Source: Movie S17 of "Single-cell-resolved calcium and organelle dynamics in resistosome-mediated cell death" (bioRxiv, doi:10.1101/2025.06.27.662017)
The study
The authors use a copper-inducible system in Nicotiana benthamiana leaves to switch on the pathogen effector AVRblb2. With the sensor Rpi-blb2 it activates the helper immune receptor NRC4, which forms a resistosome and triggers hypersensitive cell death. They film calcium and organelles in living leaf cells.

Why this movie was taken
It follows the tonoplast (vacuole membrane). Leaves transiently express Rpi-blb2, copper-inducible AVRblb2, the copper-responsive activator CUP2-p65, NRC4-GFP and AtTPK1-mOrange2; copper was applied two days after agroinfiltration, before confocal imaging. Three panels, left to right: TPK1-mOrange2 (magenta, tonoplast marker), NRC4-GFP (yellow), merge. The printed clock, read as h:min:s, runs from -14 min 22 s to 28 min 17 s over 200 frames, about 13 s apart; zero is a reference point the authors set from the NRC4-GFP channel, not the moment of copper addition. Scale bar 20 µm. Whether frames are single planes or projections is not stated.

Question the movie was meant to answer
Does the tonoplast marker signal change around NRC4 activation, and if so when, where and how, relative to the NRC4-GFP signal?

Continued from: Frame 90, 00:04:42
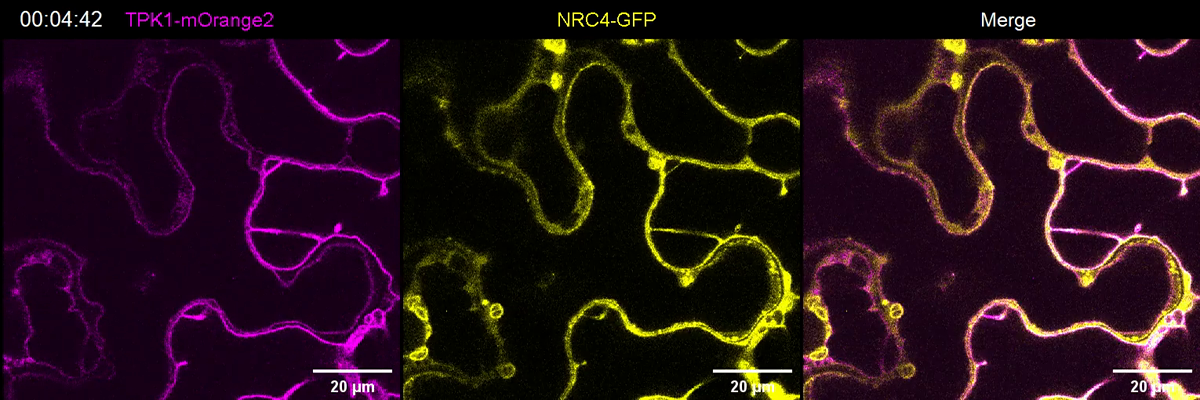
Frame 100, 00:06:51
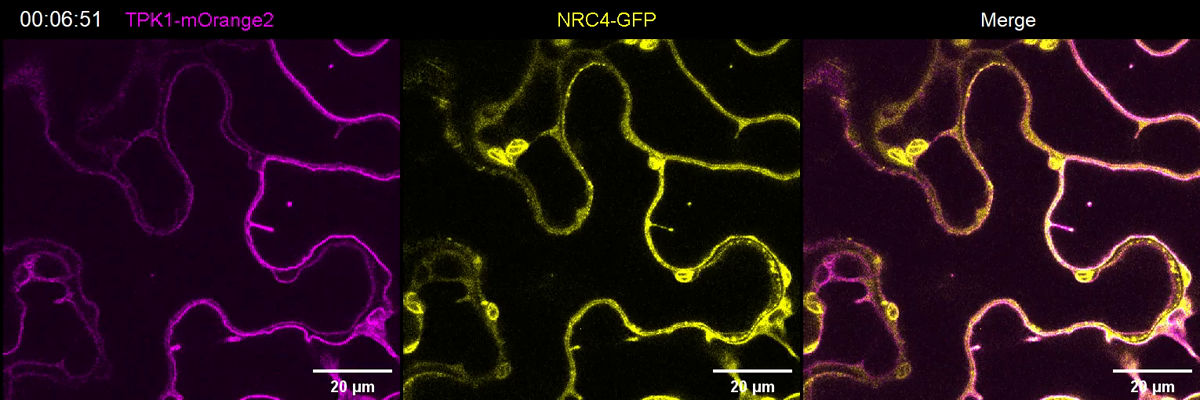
The central cell's NRC4 keeps condensing while its neighbours go on hauling cytoplasm and organelles. In its right-hand lobe the NRC4 layer is by now much grainier than at zero, and its upper-lobe dots hold position. Two NRC4-rimmed bodies about 5 µm across, on its lower-left and right-hand margins, sit still; they are probably plastids, stranded when transport stopped.

Organelles still ride the stream next door. In the upper-left cell, blurred NRC4-rich masses appear on the lobe's flank at 05:08 beside a strand crossing the tip. The strand bows and is out of view by 05:47, when two sharp oval bodies lie at the neck; one anchors a bridge by 06:25. Their bright NRC4 rims, paler interiors and similar size suggest plastids wrapped in NRC4-bearing cytoplasm or carrying NRC4 on their envelope, so some earlier compact bodies may be plastids too.

Below the wall junction, the right-hand neighbour's strand is reduced to a stub by 05:08, and a TPK1 dot in its lumen from 06:12 is probably a strand cut end-on. The central cell's TPK1 remains at its reduced level. NRC4 does not enter any lumen.

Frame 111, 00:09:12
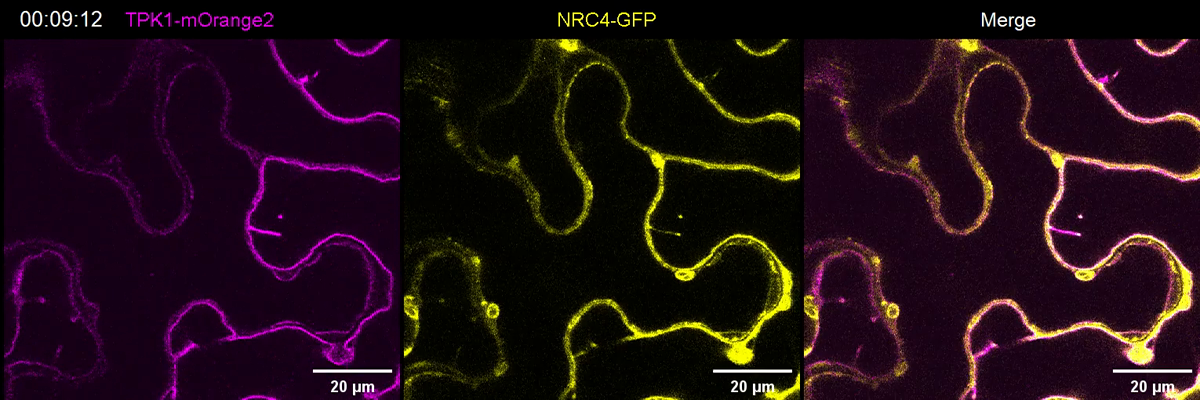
The central cell stays arrested with fixed NRC4 dots, and TPK1 along its upper lobe slips again, while the surrounding cells still stream. From about 08:00 the signal there falls from near 43% to 31% of baseline by 09:12, whereas walls between other cells still keep more than 80%. NRC4 in the same margin also weakens, so a focus change could contribute to this second, smaller step. In the right-hand lobe's layer, diffuse NRC4 has fallen by about a third since zero while bright grains remain near the wall, consistent with cytosolic receptor moving into clusters.

In the upper-left cell, the two plastid-like bodies leave the lobe neck by 07:17, and a bridge closes off the lobe at 07:42, shifts up the neck and is lost by 08:47, so its transport still works. In the lower cell, TPK1-rich folds open into a rounded NRC4-free chamber by 07:17; beside it an NRC4-rich mass settles inside a TPK1 outline, probably pooled cytoplasm or organelles. The lower-left cell's bridge straightens, then breaks up by 09:12. The right-hand neighbour's stub barely moves. No tonoplast rupture is visible.

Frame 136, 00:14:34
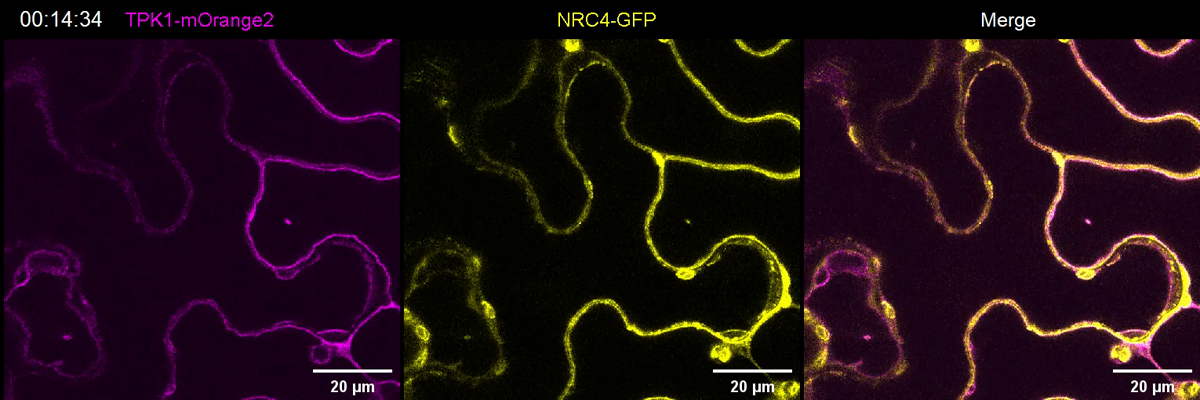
NRC4 clustering in the central cell becomes unmistakable: along its upper lobe the dots now stand out as a row of fixed bright puncta, clearly sharper than at 09:12, while the smooth signal between them weakens. Their positions persist for minutes, and no strand enters that cell's vacuole. TPK1 on its upper lobe is down to about 15-25% of baseline. Walls between other cells also lose signal between about 10 and 13 min, to near 60-65%, so part of this later decline is shared across the field and could be bleaching or focus.

The neighbours are less uniform. In the right-hand neighbour, the stub lengthens into a strand by 10:55 and persists through 12:51, then is a rod by 13:43 and a dot by 14:34. In the lower-left cell, a bridge seals off the lobe tip at 10:55, collapses into folds, and TPK1-lined chambers occupy the tip again by 14:34, so that cell is fully mobile. TPK1-rich rings in the top-right cell, paired by 12:51 and gone by 14:34, are probably vacuolar bulbs. The upper-left cell shows little strand movement.

In the lower cell, the NRC4-rich mass resolves into rimmed, plastid-like bodies beside a TPK1-rich web. No rupture is evident.

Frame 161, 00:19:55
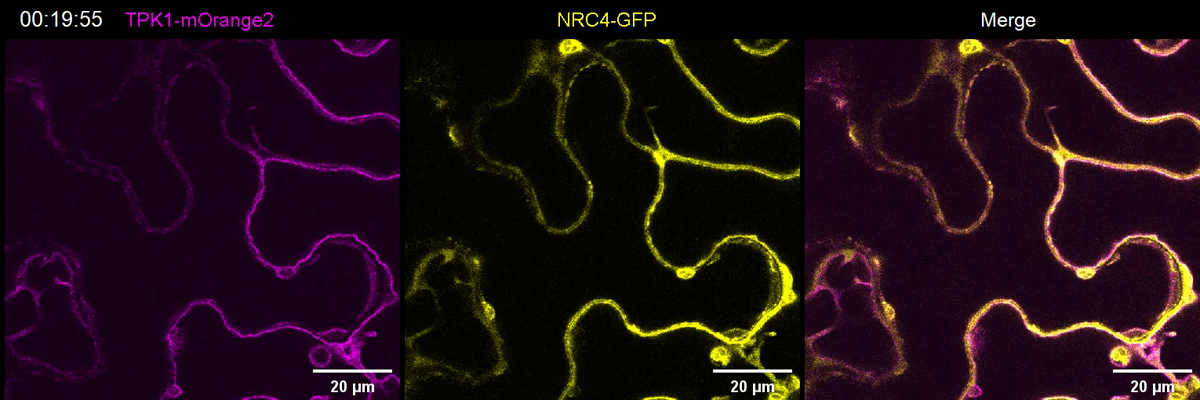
The central cell holds a stable post-activation state nearly 20 minutes past zero: fixed NRC4 puncta along its upper lobe, a still NRC4 layer in the right-hand lobe, weak TPK1 and no transvacuolar strands, yet a boundary that still keeps NRC4 out of the lumen. Loss of tonoplast signal here has not led to rupture over this time.

The lower-left cell is the clearest contrast, because it shares a wall with the arrested cell and keeps moving. A bridge crosses its lobe by 15:25, becomes a rod anchored on one side by 17:21, and opens at its base into a small loop at 18:13. Branched membranes close off the tip by 19:04 and give way to curved strands and an NRC4-rich wedge at 19:55. Its own tonoplast is steadily bright, beside the central cell's faint one. Actin-myosin pulling probably drives this, with tilt contributing.

In the lower cell, the web at the wall corner broadens from 18:13 into a perforated cytoplasmic sheet beside a plastid-like body in a TPK1 ring. A strand leaves the wall junction into the upper-right cell at 19:55. The right-hand neighbour's vacuole, by contrast, shows no strands in this plane.

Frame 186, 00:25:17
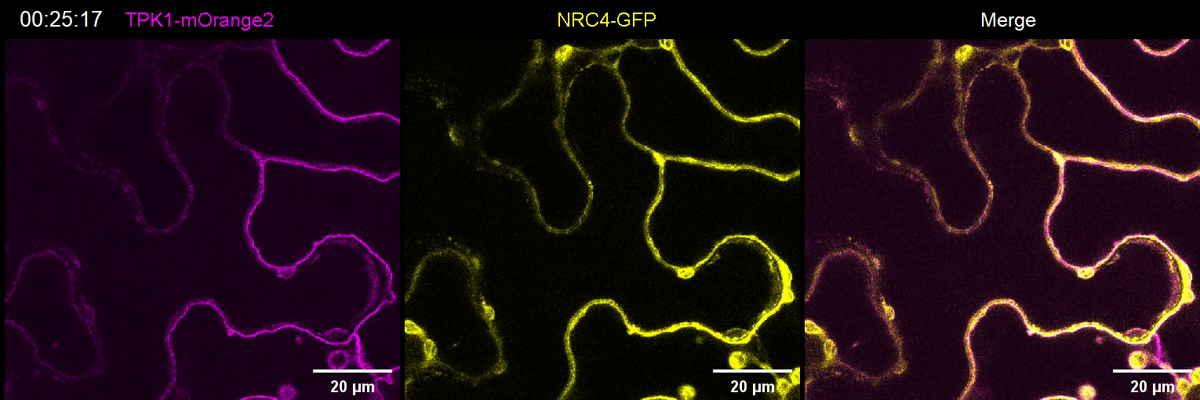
A second cell now begins to change: the lower-left cell goes quiet and then its tonoplast dims, the same order the central cell showed before its NRC4 puncta. Its branched membranes give way to a thin bridge by 20:47, a short rod by 21:38 and little more than a dot by 25:17. Its own tonoplast, steady until about 24:00, has lost roughly a third of its TPK1 by 25:17, with no comparable step in NRC4 along that margin, which is still fairly smooth. Walls between other cells hold level, so field-wide bleaching is unlikely. The early strand loss could be recoil or failing actin-myosin pulling; whether NRC4 is activating in this cell cannot yet be said.

Plastid-like, NRC4-rimmed bodies gather on this cell's flank from 22:30 and are distinct by 24:26. In the lower cell, the perforated sheet thins to threads, returns as a TPK1-rich sheet at 24:26, then largely disappears, while the TPK1-ringed body stays. The strand at the wall junction is gone by 20:47.

The central cell keeps its fixed puncta, weak TPK1 and thick right-hand layer. No lumen fills with NRC4.

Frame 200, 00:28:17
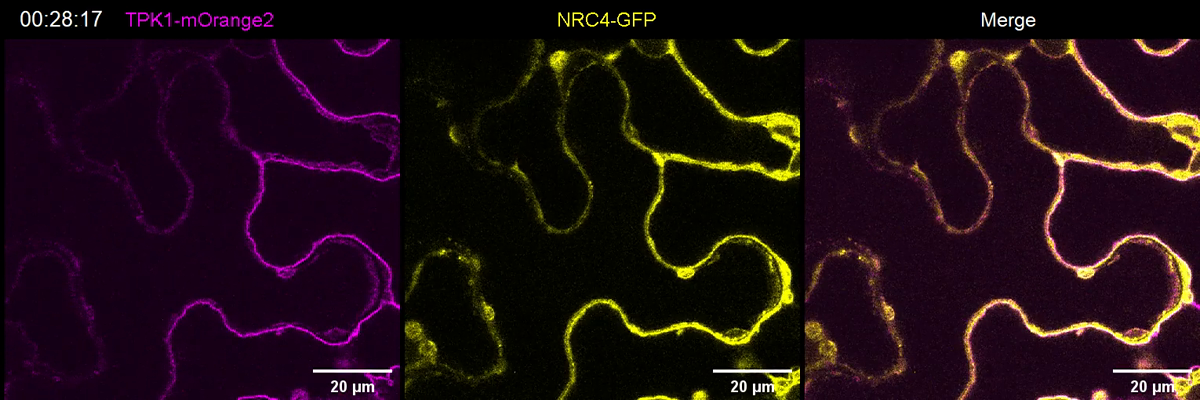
The lower-left cell completes the sequence begun before 25:17, giving a second, independent response in the same field. Its own tonoplast falls to about a third of its earlier TPK1 by 26:21 and stays there. From about 25:43 the smooth NRC4 along its margin breaks into patches, which persist in place and sharpen through 28:17 while total NRC4 there hardly changes, so the receptor is being redistributed. Strands do not return, and the nearby NRC4-rimmed bodies look rounder and blotchier. TPK1 loss thus again begins before NRC4 visibly clusters, by about a minute.

Other cells still move. In the upper-right cell, projections rise from both walls by 26:21, cytoplasm thickens at one end by 27:51, and by 28:17 it forms a bulky NRC4-rich web around NRC4-free chambers, probably pooled by streaming. In the upper-left lobe, a stub at 27:13 becomes a bridge by 27:51, then is gone. The lower cell's TPK1-ringed body leaves view.

The central cell keeps its puncta and faint tonoplast. Through 28 minutes past its zero, this plane shows neither rupture nor NRC4 flooding its lumen; later collapse cannot be excluded.

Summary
These leaf epidermal cells press a thin layer of cytoplasm around large vacuoles. TPK1 marks the tonoplast; NRC4 marks cytoplasm at rest and is expected to form membrane resistosomes when Rpi-blb2 senses AVRblb2.

Until about -03:00 every cell moves cytoplasmic strands through an intact vacuole, probably by actin and myosin. The large central cell then responds alone. Its strands stop, fragments scatter through its vacuole from about -02:09 to -00:52, its TPK1 drops from about -02:22, and its tonoplast draws about 2 µm away from the right-hand lobe's wall. NRC4 dots appear on its upper lobe around zero, become fixed within minutes and sharpen strongly after about 09:30, while diffuse NRC4 in the right-hand lobe falls by about a third by 09:12. No strands form in it again. Neighbours across the same walls keep streaming, so arrest is specific to the cell. From about 24:00 the lower-left cell repeats the sequence: strands gone, TPK1 down to about a third, then NRC4 patches. No vacuole fills with NRC4, so neither rupture nor collapse is seen by 28:17.

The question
Yes. TPK1 falls in the responding cell, starting about two minutes before zero and before NRC4 puncta are visible. On the central cell's walls it drops to 35-65% of baseline by zero, most of it within about 80 s; these walls include the neighbour's bright tonoplast, so the cell's own loss is larger. Where the two tonoplasts resolve, only the central cell's fades. Walls between other cells keep over 80%, and NRC4 does not fall in step, which excludes simple bleaching or focus for this step. A slower decline after about 8 min is partly shared by all walls, so bleaching or focus may contribute there. The lower-left cell shows the same order, TPK1 loss leading clustering by about a minute. In another movie of the study (Movie S18), TPK1 in one cell more than halves within one 102 s interval, and puncta appear in the next frame. The order is TPK1 loss, then visible clusters; NRC4 channels may act before clusters are visible, so this does not show that the tonoplast changes before NRC4 activates.

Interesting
First, the tonoplast loses signal within about a minute yet still excludes NRC4. TPK1 could be removed, or an acid shift in the cytosol could dim mOrange2, which is pH-sensitive (PMC4474633); GFP does not dim with it, which makes acid alone less likely. I am confident of the loss, unsure of the cause. A second, pH-insensitive tonoplast marker and a cytosolic pH sensor, with an NRC4 channel mutant, would separate these.

Second, strand arrest, vacuole retreat and TPK1 loss fall within about two minutes of each other. Failing actin support and water or ion movement are both plausible; nothing here reports either. Actin and calcium markers with volume imaging would order them.

Third, one cell switches while its neighbours stay mobile, and an adjoining cell follows about 26 min later. This could be separate timing of effector expression or a signal from the first cell; two cells cannot decide. Mosaic expression of the effector would test it.

